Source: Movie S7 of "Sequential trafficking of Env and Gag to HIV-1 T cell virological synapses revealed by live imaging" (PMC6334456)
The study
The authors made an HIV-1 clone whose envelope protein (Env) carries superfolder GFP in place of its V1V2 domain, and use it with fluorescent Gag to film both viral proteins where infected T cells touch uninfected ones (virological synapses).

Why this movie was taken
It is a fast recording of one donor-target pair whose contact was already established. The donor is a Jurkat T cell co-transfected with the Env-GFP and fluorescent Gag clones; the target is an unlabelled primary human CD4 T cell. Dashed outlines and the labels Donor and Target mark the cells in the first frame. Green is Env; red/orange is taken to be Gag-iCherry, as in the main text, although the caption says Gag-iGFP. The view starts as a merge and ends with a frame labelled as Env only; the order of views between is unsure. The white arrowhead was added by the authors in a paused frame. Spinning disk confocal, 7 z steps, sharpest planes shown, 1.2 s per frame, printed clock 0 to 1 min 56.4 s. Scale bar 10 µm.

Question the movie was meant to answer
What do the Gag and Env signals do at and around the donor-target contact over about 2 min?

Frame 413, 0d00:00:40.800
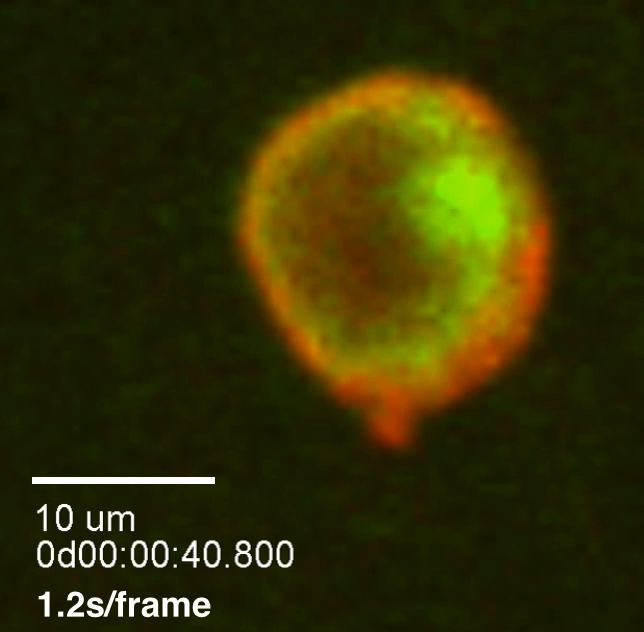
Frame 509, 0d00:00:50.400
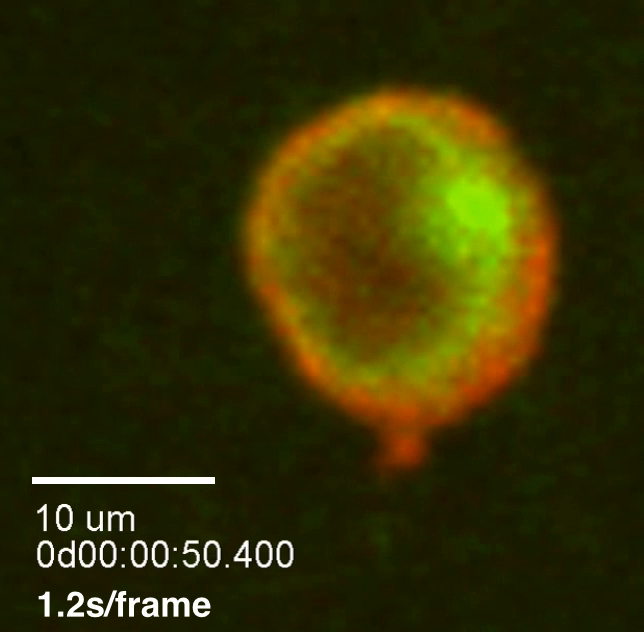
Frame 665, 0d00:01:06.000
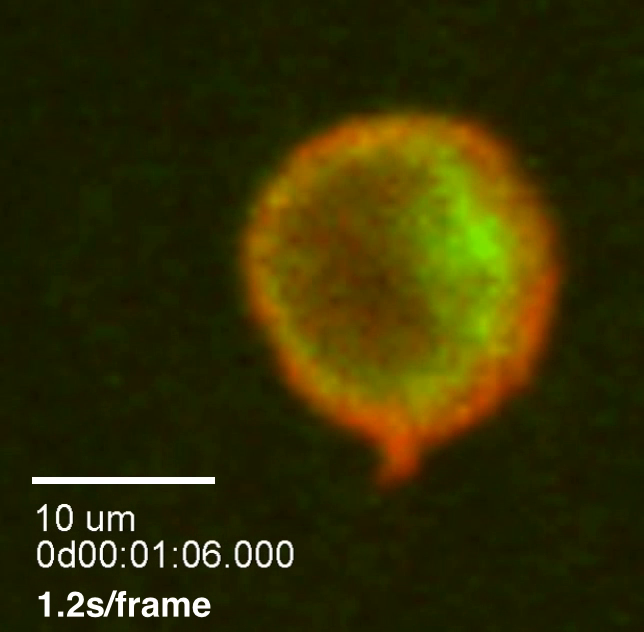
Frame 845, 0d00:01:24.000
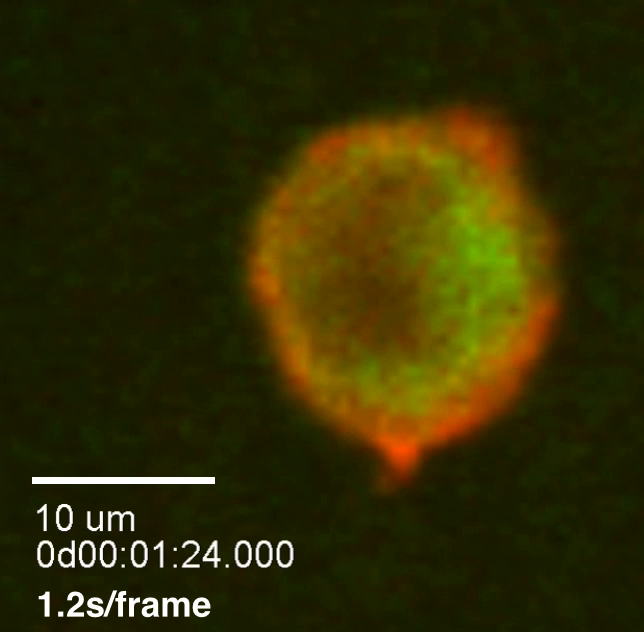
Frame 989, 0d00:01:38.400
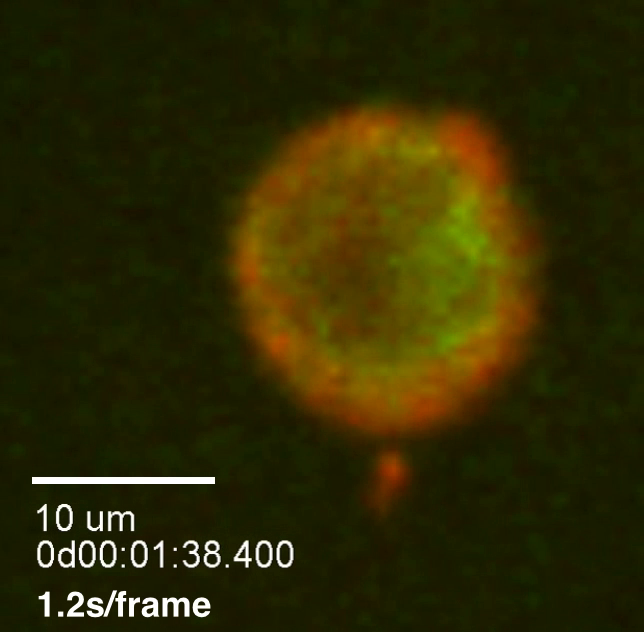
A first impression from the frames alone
The Gag body ends near the middle of the target's original outline. Seen: the authors' outline places the target just beyond the contact at 0:00. By eye, the shed body finally lies about 7 µm beyond the original contact, near the centre of that outline, and the donor edge itself had advanced several micrometres into the outlined area. Inference: the target must have moved away, deformed, or overlapped the donor in depth. Otherwise the Gag stalk pushed into, or slid over, the target. The notes favour a target that pulls, but an invaginating protrusion taken up by the target would give the same Gag picture and would be a different route of transfer.

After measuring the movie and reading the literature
Shed Gag body sits inside target's starting outline
In one filmed cell pair, a fragment rich in viral protein that broke off an infected T cell ends up where the middle of the uninfected cell was first drawn, probably because the cells moved or deformed after the drawing, but the movie cannot show whether the fragment is on, in, above or below that cell.

An infected Jurkat donor sheds a Gag-rich body during a two-minute contact with an unlabelled CD4 T cell. The target is never visible here: no bright-field frame exists and its background signal is indistinguishable. What the target did is therefore inferred, from one pair.

The observation itself is right. The traced outline is centred at (480,362) px and 13.7 µm across; the body ends near (493,382), about 1.3 µm away and 7.4 µm beyond the outline's upper edge.

But the outline describes only the first few seconds; it is gone by 6.0 s. Between 7 and 96 s the Gag front advances 6.07 µm, the donor's rear advances 4.04 µm with it, and the cell lengthens by only 2 µm. Most of the apparent penetration is the whole donor moving. Its broad rounded edge comes to lie nearly half way down the outline. If the outline was roughly right, the target moved, deformed or was overlapped, as the reader reasoned.

Which one is untested. The neck parts at about 97-99 s; the donor then returns more than 3 µm while the body goes on 0.6 µm the other way. Uniform stage drift cannot do that. It fits a donor that had been linked to something moving away, but the return starts just before separation and lasts 18 s, so active withdrawal would look similar. In Movie S4, by eye, a visible target and its donor shift and the donor becomes pointed.

A faint green spot inside the outline gives a mixed answer. Its linked path beats 500 shuffles, but stacking in moving coordinates failed, a neighbouring box also drifts, weak implants were missed, and it is lost after separation. Taken at face value, the tip closes on it from 7.4 to 2.9 µm by 55 s before it retreats: evidence against simple steady retreat. I therefore split 0.60 between retreat and indentation followed by retreat, and keep overlap in depth at 0.18.

Nothing demonstrates invagination or uptake. In Fig. 7, one different event with bright field, the punctum is at the target's edge. None of four other movies repeats the event.

The paper reports this movie as co-transfer within two minutes and, in the passages read, does not discuss position. Synapses stretched between moving cells and Gag clusters passed through extensions are already described. This is real, but mostly the ordinary result of comparing a late object with an early outline; only the measured geometry of one event is new.

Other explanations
1. Donor over or under the target (overlap in depth): about 0.18. For: sharpest-plane display, 7 z steps, no target marker, donor dimming around separation, early closing of tip on the faint spot. Against: stalk and body stay fairly sharp. Not excluded, no test available.
2. Gag protrusion invaginated into the target and taken up: about 0.07. For: front advanced, and the faint spot did not at first retreat. Against: the broad donor body advanced too, and two thirds of the displacement is whole-cell motion. In 1 of 1 transfer event shown with bright field (Fig. 7) the punctum lies at the target's edge. Enclosure is untested.
3. Stage drift or an inaccurate outline: about 0.10. Uniform drift cannot move donor and body in opposite directions after separation, but drift before separation cannot be excluded.
4. Other, such as donor crawling and then withdrawing with the body stuck to the substrate: about 0.05; target pull is untested throughout.

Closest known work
PMC3185721 (opened, passages) is the nearest for mechanism: a review saying nanotubes seen after infected and target cells separate might be 'stretched synapses' that keep contact while cells migrate, and that target-cell filopodia can carry virus. Same: contact stretched by cell motion. Left as new: only the measured geometry of one separation (6 µm front advance, 4 µm donor translation, 3 µm return).
PMC6334456 (opened, source): the same event, reported as transfer.
PMC9587459 (opened, passages): Jurkat imaging of Gag-iGFP clusters transferred through cell extensions, with Gag left on the acceptor surface. Differs: no displacement against an outline.
PMC4690882 (opened, passages): small syncytia transfer virus through transient contacts; contacts in lymph node lasted no longer than two minutes. Different donors.
PMC3164651 (opened, passages): electron tomography of many small synaptic contact zones; no long donor protrusion inside a target in passages returned.
PMC2965768 (abstract only): Gag-bearing uropods contact targets.
PMC2756521: not available.

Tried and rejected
Target as background signal or shadow: inside-outline mean equals distance-matched background within 0.4 grey level. No positive control, so this says only that the target cannot be recovered this way.
Red haze beneath the contact: below the flank control at 7-40 s (27.3 v 28.3 at first) but above it by 0.4-1.0 grey level at 40-96 s; in the kymograph it recedes with the donor after separation. Most likely glare; an out-of-focus stalk is not excluded.
Faint green spot: single-window peaks 2.9-4.5 sd, generally matched or exceeded elsewhere; stacking in tip- or rear-following coordinates gave no exceptional peak (2.3-3.3 sd, v 6-7 elsewhere near the donor), and reversed or static shifts did as well or better (3.6-5.0 sd), which speaks against a spot moving with the tip. Path test passed time shuffling (0 of 500), but a neighbouring box also gave a downward path (p 0.04) and only the strongest of 3 implants was recovered. Odd/even halves agreed in about 6 of 8 tethered windows; 66-77 s and all windows after separation were poor. Weak red at the spot (1-4 sd) leaves its nature open.
Uniform stage drift as the whole cause: rejected by opposite motion after separation.

